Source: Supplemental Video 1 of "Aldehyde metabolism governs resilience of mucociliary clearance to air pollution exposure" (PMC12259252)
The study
The authors expose mice to diesel exhaust particles or to naphthalene, a pollutant chemical used to cause oxidative airway injury, and test what the aldehyde-degrading enzyme ALDH1A1 does in the airway lining and its cilia.

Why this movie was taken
To look directly at cilia in living tissue from naphthalene-exposed mice. Left panel: Aldh1a1+/- (heterozygous, used as control). Right panel: Aldh1a1-/- (no ALDH1A1). Tracheas were removed, stained with CellMask Plasma Membrane Orange (orange; marks plasma membrane, which also covers the cilia) and filmed by confocal microscopy in fast resonant mode at 29.3 frames per second. The printed clock runs from 00:00:00:00 to 00:00:08:20; the last field appears to count frames, so about 8.7 s in total. Scale bar 2 µm. The exact naphthalene schedule for this movie is not certain.

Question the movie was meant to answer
How do the cilia look and move in each genotype after naphthalene exposure, and do the two differ?

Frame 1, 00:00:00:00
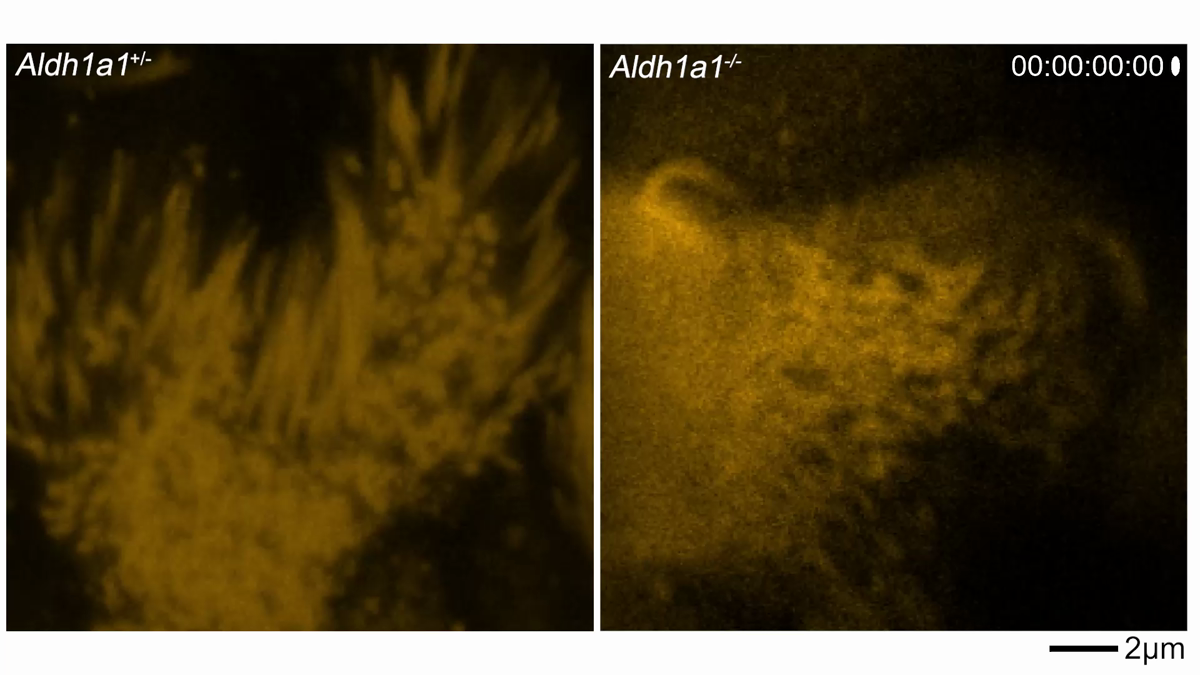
The airway lining here includes multiciliated cells, each normally carrying a couple of hundred motile cilia that sweep mucus and trapped particles out of the trachea. In each cilium, dynein motors use ATP to slide the microtubule doublets of a 9+2 axoneme, and neighbouring cilia beat in coordinated strokes, typically around 10 to 20 times per second in mouse airway. Naphthalene is activated by cytochrome P450s, mainly in club cells, and the resulting oxidative stress can peroxidise membrane lipids into reactive aldehydes. ALDH1A1 oxidises such aldehydes to less reactive acids, so the test is whether cilia suffer without it.

In the heterozygous tissue, the cells still bear a dense coat of cilia several micrometres long, roughly parallel within tufts; the dots beside them are probably cilia or microvilli cut across. The knockout cell shows no such brush. Its membrane forms a short, net-like texture, probably microvilli, ridges or ciliary stubs, with a hooked, cilium-like process at one edge and a faint arc at the other. That suggests sparse or misshapen cilia, though a different viewing angle or focal plane could hide some, and the hazier stain could reflect dye uptake or out-of-focus membrane. Beating cannot be judged from one frame.

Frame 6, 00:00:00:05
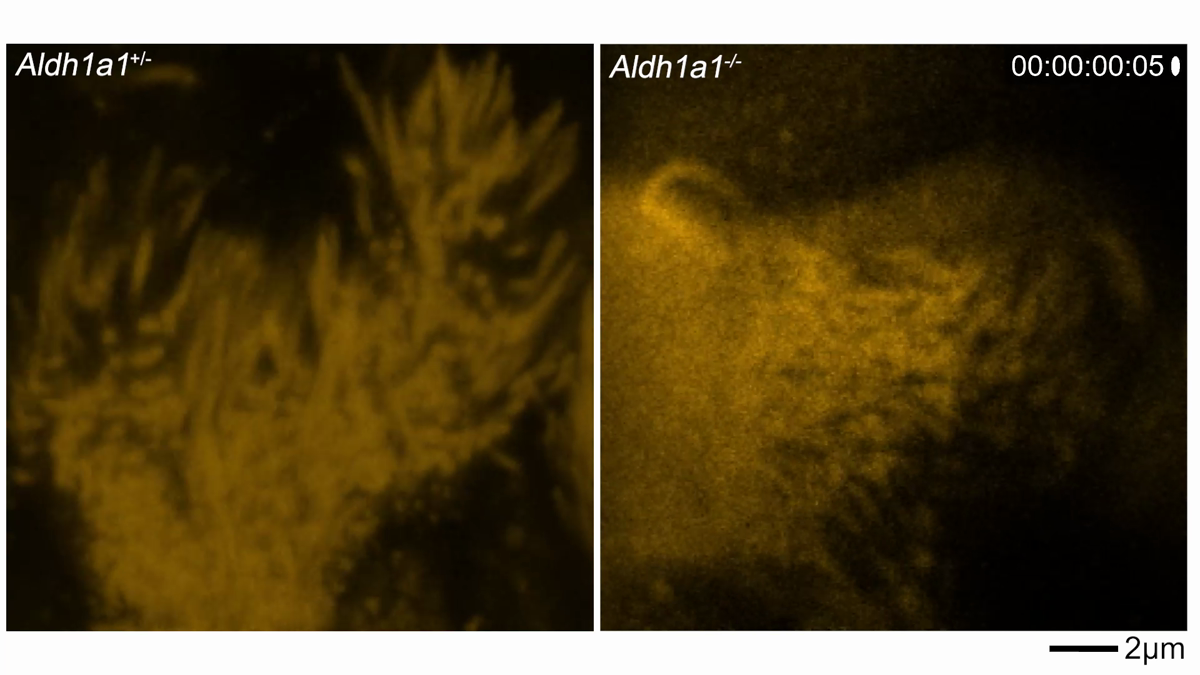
The heterozygous cilia are beating: within about 0.17 s their tufts rearrange while staying rooted in the same places, which rules out tissue drift. The left tuft's long profiles give way to short, crosscut ones, while cilia in the upper right tuft lengthen and fan out, as expected when shafts swing through a thin optical section. The dense bed below them also changes texture, so it is probably a carpet of obliquely cut cilia rather than bare cell body. The tufts are at different points of their cycle, which could reflect a metachronal wave or cells beating at different rates. At 29.3 frames per second, a 10 to 20 Hz beat would get only about two or three samples per cycle, so rate and stroke direction remain uncertain.

The knockout cell is quieter but not still. Its hooked process and faint arc barely move, yet the net between them shifts and slanted shafts beside it brighten and change position. Microvilli would not normally move this fast, so I now favour motile cilia seen obliquely, at least in part, over a static net of ridges. Their excursions look small, perhaps because aldehyde damage limits bending or dynein activity, but viewing angle could also foreshorten the stroke.

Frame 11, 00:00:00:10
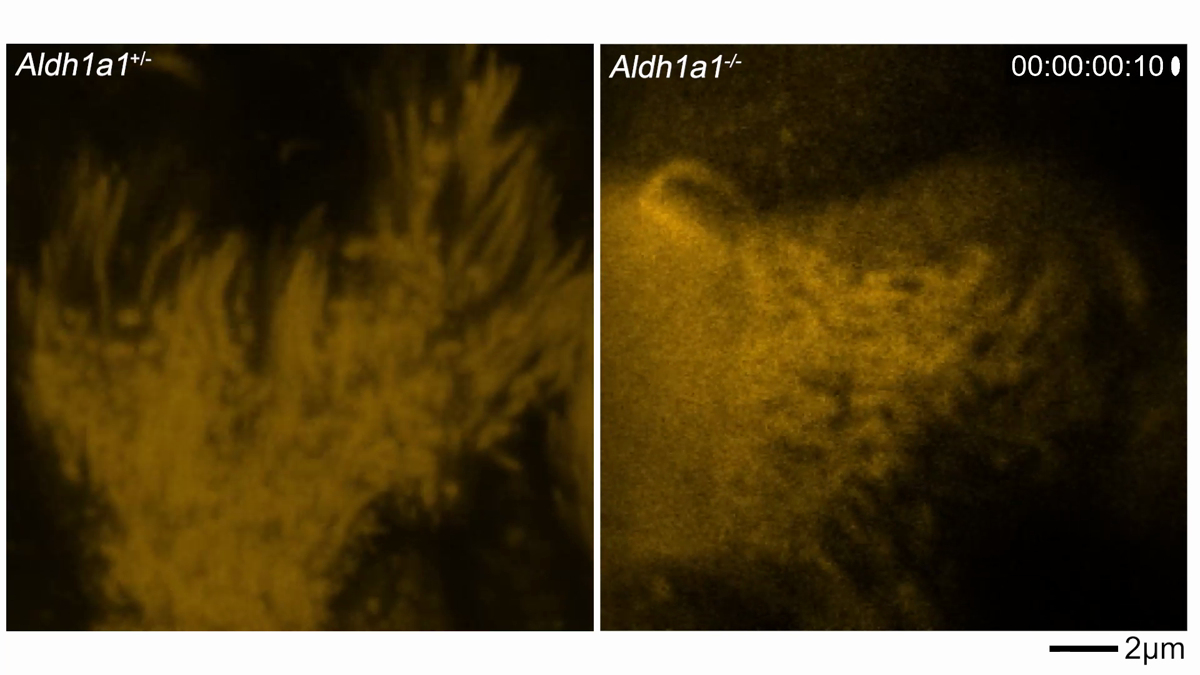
The heterozygous cilia keep cycling through large strokes, and neighbouring tufts appear to run at different speeds. The left tuft comes back by clock 00:00:00:10 to rows of crosscut profiles much like those of 00:00:00:04 to 00:00:00:05, suggesting a cycle of about 0.2 s, or 5 Hz. Over the same frames the upper right tuft changes steadily in one direction, so its stroke is slower. The central tuft draws into parallel, raked shafts, then separates into two bundles with a gap between them by 00:00:00:10. Shafts within a tuft move together while neighbouring tufts differ, so coordination appears local. One such interval cannot exclude a faster beat caught in slow motion by the frame rate.

The knockout cell shows no comparable tuft-wide sweep. Its hook and arc hold their shape over these five intervals, which is too short to call them stalled if control strokes themselves take 0.2 s or longer. The net still shifts finely, and by 00:00:00:10 a short process pushes out from its upper outer corner, as a single cilium or small clump might. Without an untreated knockout, naphthalene cannot be singled out as the cause.

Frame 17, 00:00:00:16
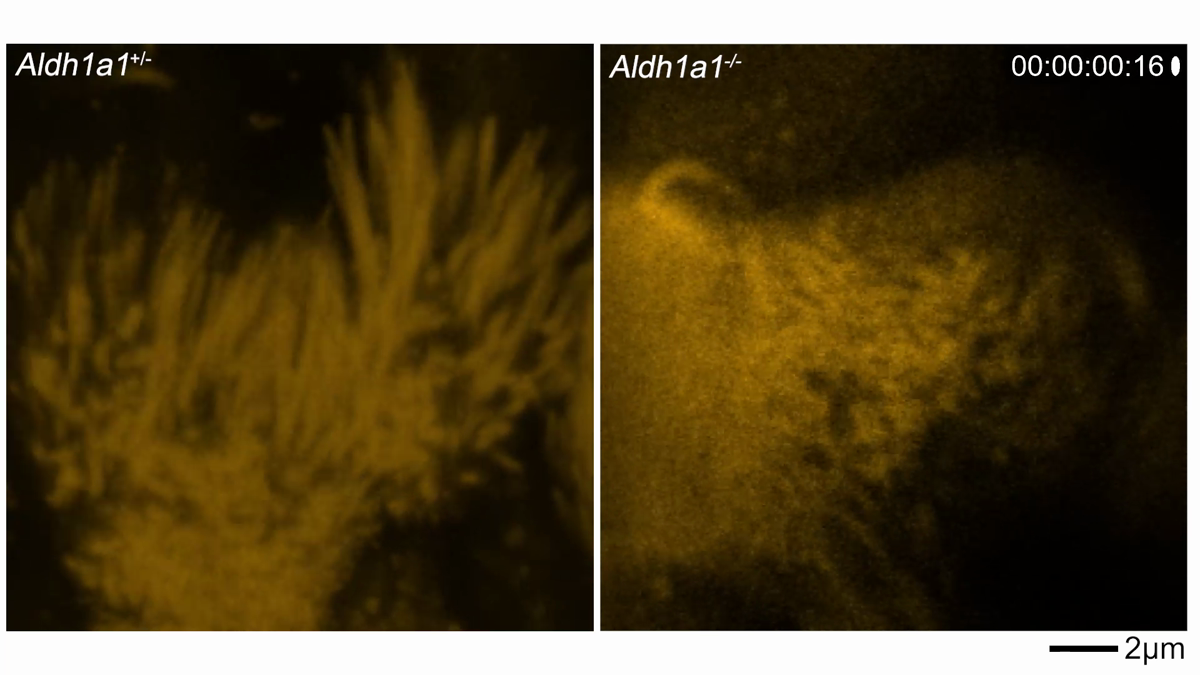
The heterozygous cilia go on bending and sweeping, and in the slower tufts the change builds over successive frames. The gap in the central tuft closes as long, parallel, raked shafts fill it, while the oblique carpet below recedes, probably because cilia are swinging up into the optical section. The upper right tuft gathers into a tall spray as the left one breaks into short profiles. One cilium in between briefly curls over at its tip around clock 00:00:00:11 to 00:00:00:12, showing an axoneme still able to bend sharply.

The knockout cell holds its hook unchanged, in contrast to that transient curl. The short process at the upper outer corner of its net stays extended, reaching about 2 µm, until about 00:00:00:16, so something on this cell moves out and then pauses. Gaps in the lower net widen modestly and streaks rearrange. Fine slanted shafts below the net keep their bases, but their free ends shift slightly, as they would if they were cilia rather than membrane ridges. Motion is therefore present but confined to single structures, and no tuft-wide sweep emerges.

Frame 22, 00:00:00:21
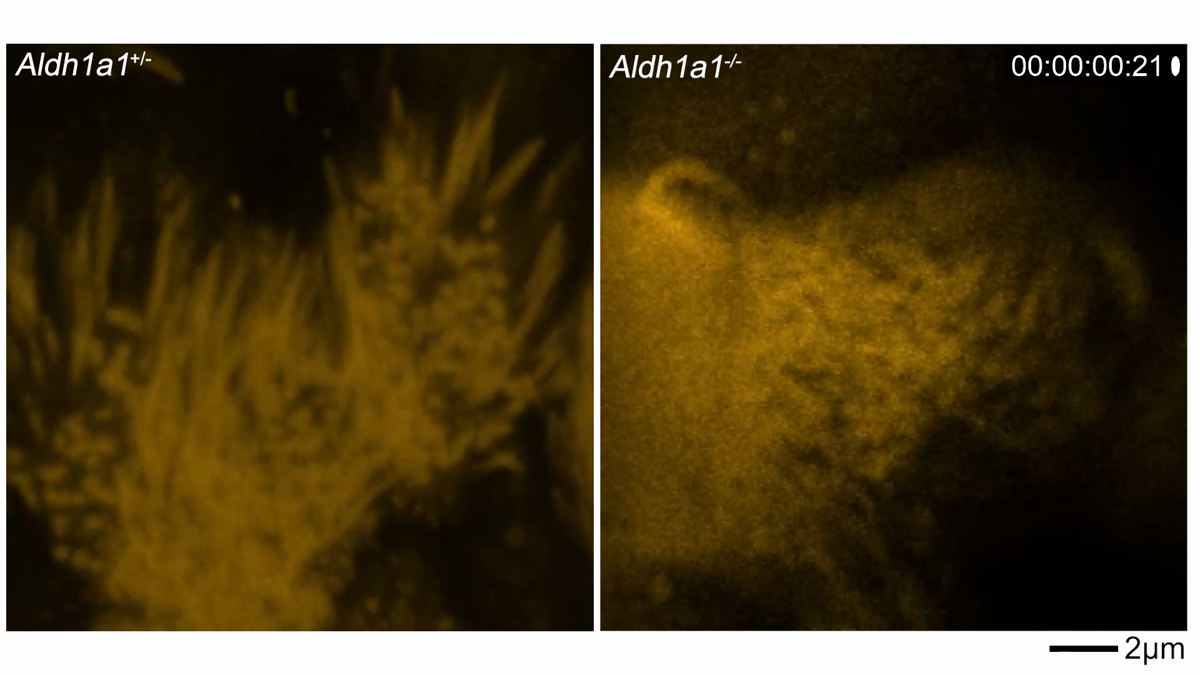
The heterozygous tufts pass through different beat phases, so their cilia are still bending actively and neighbouring tufts remain out of step. In the upper right tuft, the tall spray loses its long shafts over about three frames, and by clock 00:00:00:21 its middle is packed with rounded profiles below a few slanted tips. That rapid conversion supports reading most of those dots as crosscut cilia rather than microvilli, probably because the shafts tilt through the optical section. Meanwhile the central tuft briefly parts at clock 00:00:00:18, closes, then lengthens again into parallel shafts. It has changed course twice while the upper right tuft makes a single transition, so the two probably beat at different frequencies rather than sharing one wave.

The knockout cell produces no tuft-scale sweep, and its hook keeps its shape. The short process on its net, extended a moment ago, withdraws within about 0.1 s, by 00:00:00:17 to 00:00:00:18. A held extension followed by a quick return looks like the stroke of a slow cilium, although one event cannot establish a beat. The gaps in the net partly fill in, reversing the earlier widening, so that change was a fluctuation rather than progressive damage.

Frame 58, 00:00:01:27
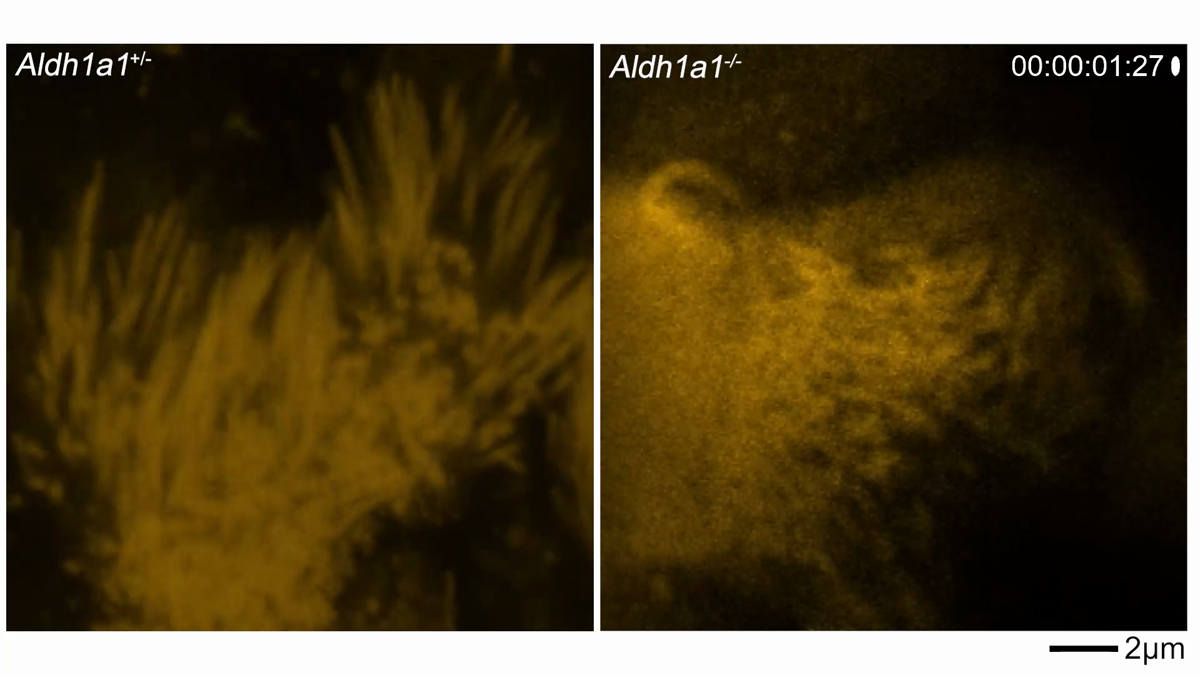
The heterozygous cells sustain vigorous beating through more than a second of further cycles, so their axonemes still have enough ATP and dynein activity for full strokes. The tufts keep their places and shaft length, while the central one alternates between long, parallel cilia and shorter profiles with open gaps. The left tuft repeats about five times per second, the central one about 3.5 times and the upper right one little more than once. Neighbouring tufts therefore drift in and out of step instead of holding a fixed phase, and nothing suggests fatigue or loss of cilia.

The knockout cell also beats, but slowly and cilium by cilium. A bent process between net and arc swings out from about clock 00:00:00:27 and is back by about 00:00:01:09. A prong then stands up from the net's upper edge from about 00:00:01:06 and snaps down over the net between 00:00:01:16 and 00:00:01:20, within about 0.15 s. That return comes about one second after its previous one. A long hold followed by a quick stroke is what a slowly beating cilium or small clump would do, and passive stirring would not easily produce it. The hook stays fixed in place while these structures move, so focal drift cannot explain them.

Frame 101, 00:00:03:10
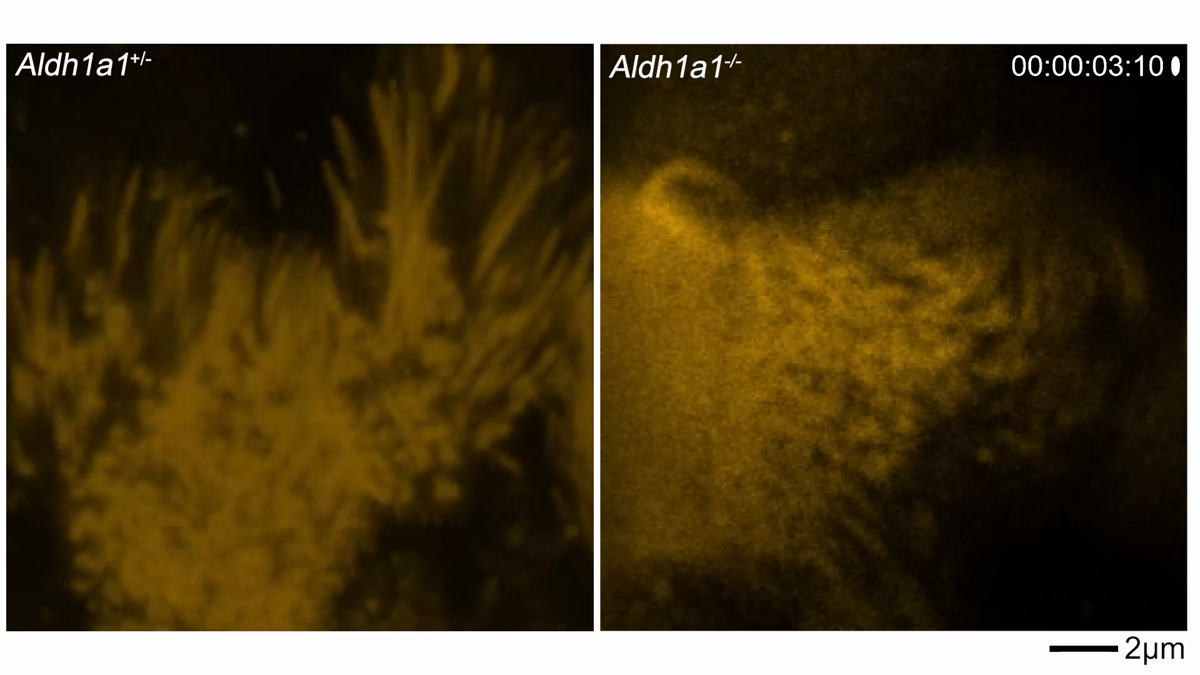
The heterozygous cells are still beating at full amplitude more than three seconds in, with no loss of cilia or sign of slowing. Their tufts keep exchanging long shafts for crosscut profiles and remain out of step: at clock 00:00:03:10 the central tuft is mostly a bed of short profiles while the upper right one fans out tall. A thin filament hooks over above the left tuft from 00:00:03:06 and lies there in fragments at 00:00:03:10. Its base cannot be followed at 00:00:03:06, so it could be a long cilium in a strong bend or a strand loose in the fluid.

The knockout cell repeats its strokes, so its movement is a slow beat. The prong on the net's upper edge rises near 00:00:02:01 and again near 00:00:02:21, dropping back at about 00:00:02:10 and 00:00:03:06, or once every 0.75 to 1 s. The bent process between net and arc also swings out twice, and at 00:00:03:03 to 00:00:03:06 it reaches the arc. The arc's sharper, bent look at that moment is therefore probably two structures in line rather than the arc itself flexing. The hook does not move at all, so these cells carry both motile processes and a rigid one. Because each process keeps its own timing, the movement still gives no tuft-wide sweep.

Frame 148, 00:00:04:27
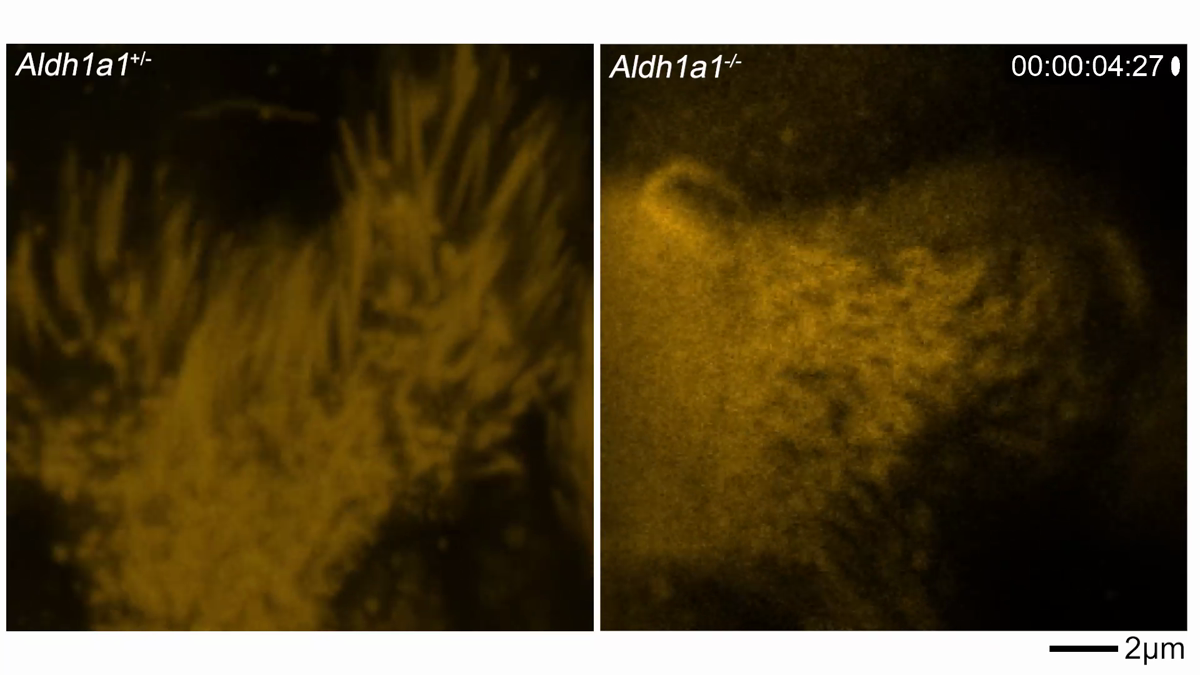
The heterozygous cells are still beating strongly after almost five seconds: their tufts keep their length and density, swap long shafts for crosscut profiles and stay out of step. A thin, membrane-stained filament 4 to 5 µm long now moves in the fluid above the left and central tufts, clear from about clock 00:00:03:14 onward. At first one end runs into the cilia of the left tuft, at 00:00:03:19 it arches back towards them, and from about 00:00:04:02 it lies free, bending, hooking and straightening until 00:00:04:27. It has the width and length of a cilium, so it is probably a shed cilium, though a mucus strand is possible. It stays near the same place for more than a second, so beating here is stirring the fluid more than carrying it away, unless the strand is tethered out of the section.

The knockout cell continues its slow beat. The prong is up at about 00:00:03:20 to 00:00:03:26 and again, clearest, at 00:00:04:15 to 00:00:04:26, collapsing within about 0.15 s by 00:00:04:27. Between those strokes the bent process swings out beside the arc, around 00:00:03:27 to 00:00:04:14. The two alternate here, but earlier they overlapped, so they are not locked in phase. A gap in the net opens and partly closes as the prong moves; the hook persists, and no tuft-scale sweep develops.

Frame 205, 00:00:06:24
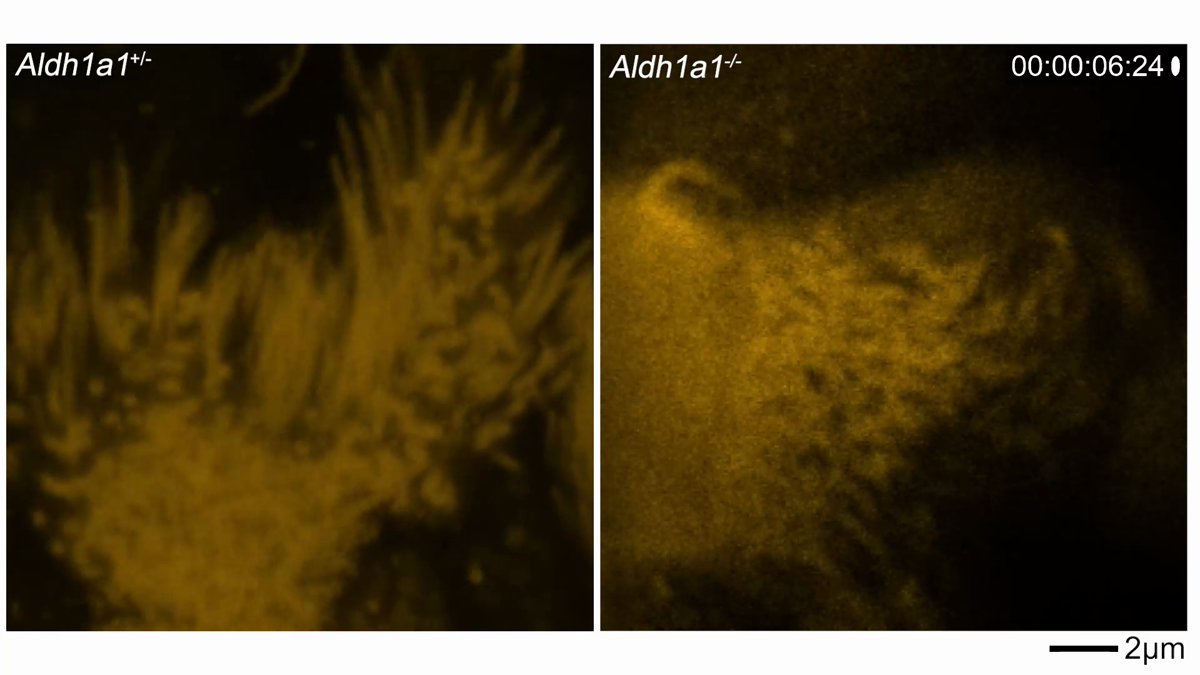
The heterozygous cells keep up full, locally coordinated strokes nearly seven seconds in, so there is still no sign that dynein drive is failing or cilia are being lost. Their central tuft passes from a raked sheet at clock 00:00:06:11 to two parted bundles at 00:00:06:16, then to a patch of crosscut profiles by 00:00:06:21, while the slower upper right tuft keeps a different phase. A filament, probably the same one, stays above the cilia through much of this interval: near 00:00:05:20 it is stretched out with one end at the tips of the upper right tuft, it grows faint, and by 00:00:06:24 it lies steeper and farther out. It has moved away from the surface only slowly, so it was probably snagged on cilia or held in a slow eddy.

The knockout cell beats on at its own slow pace. The prong is out near 00:00:05:10 to 00:00:05:16 and 00:00:06:03 to 00:00:06:11, returning about every 0.85 s, and the outer arc sharpens just after each return. The bent process peaks near 00:00:05:03, 00:00:05:29 and again at 00:00:06:24, nearer once every second. Prong and arc may thus share a rhythm while the bent process does not. These staggered, repeated strokes fit a few slow cilia with partial coupling, and the motionless hook rules out whole-cell focal drift.

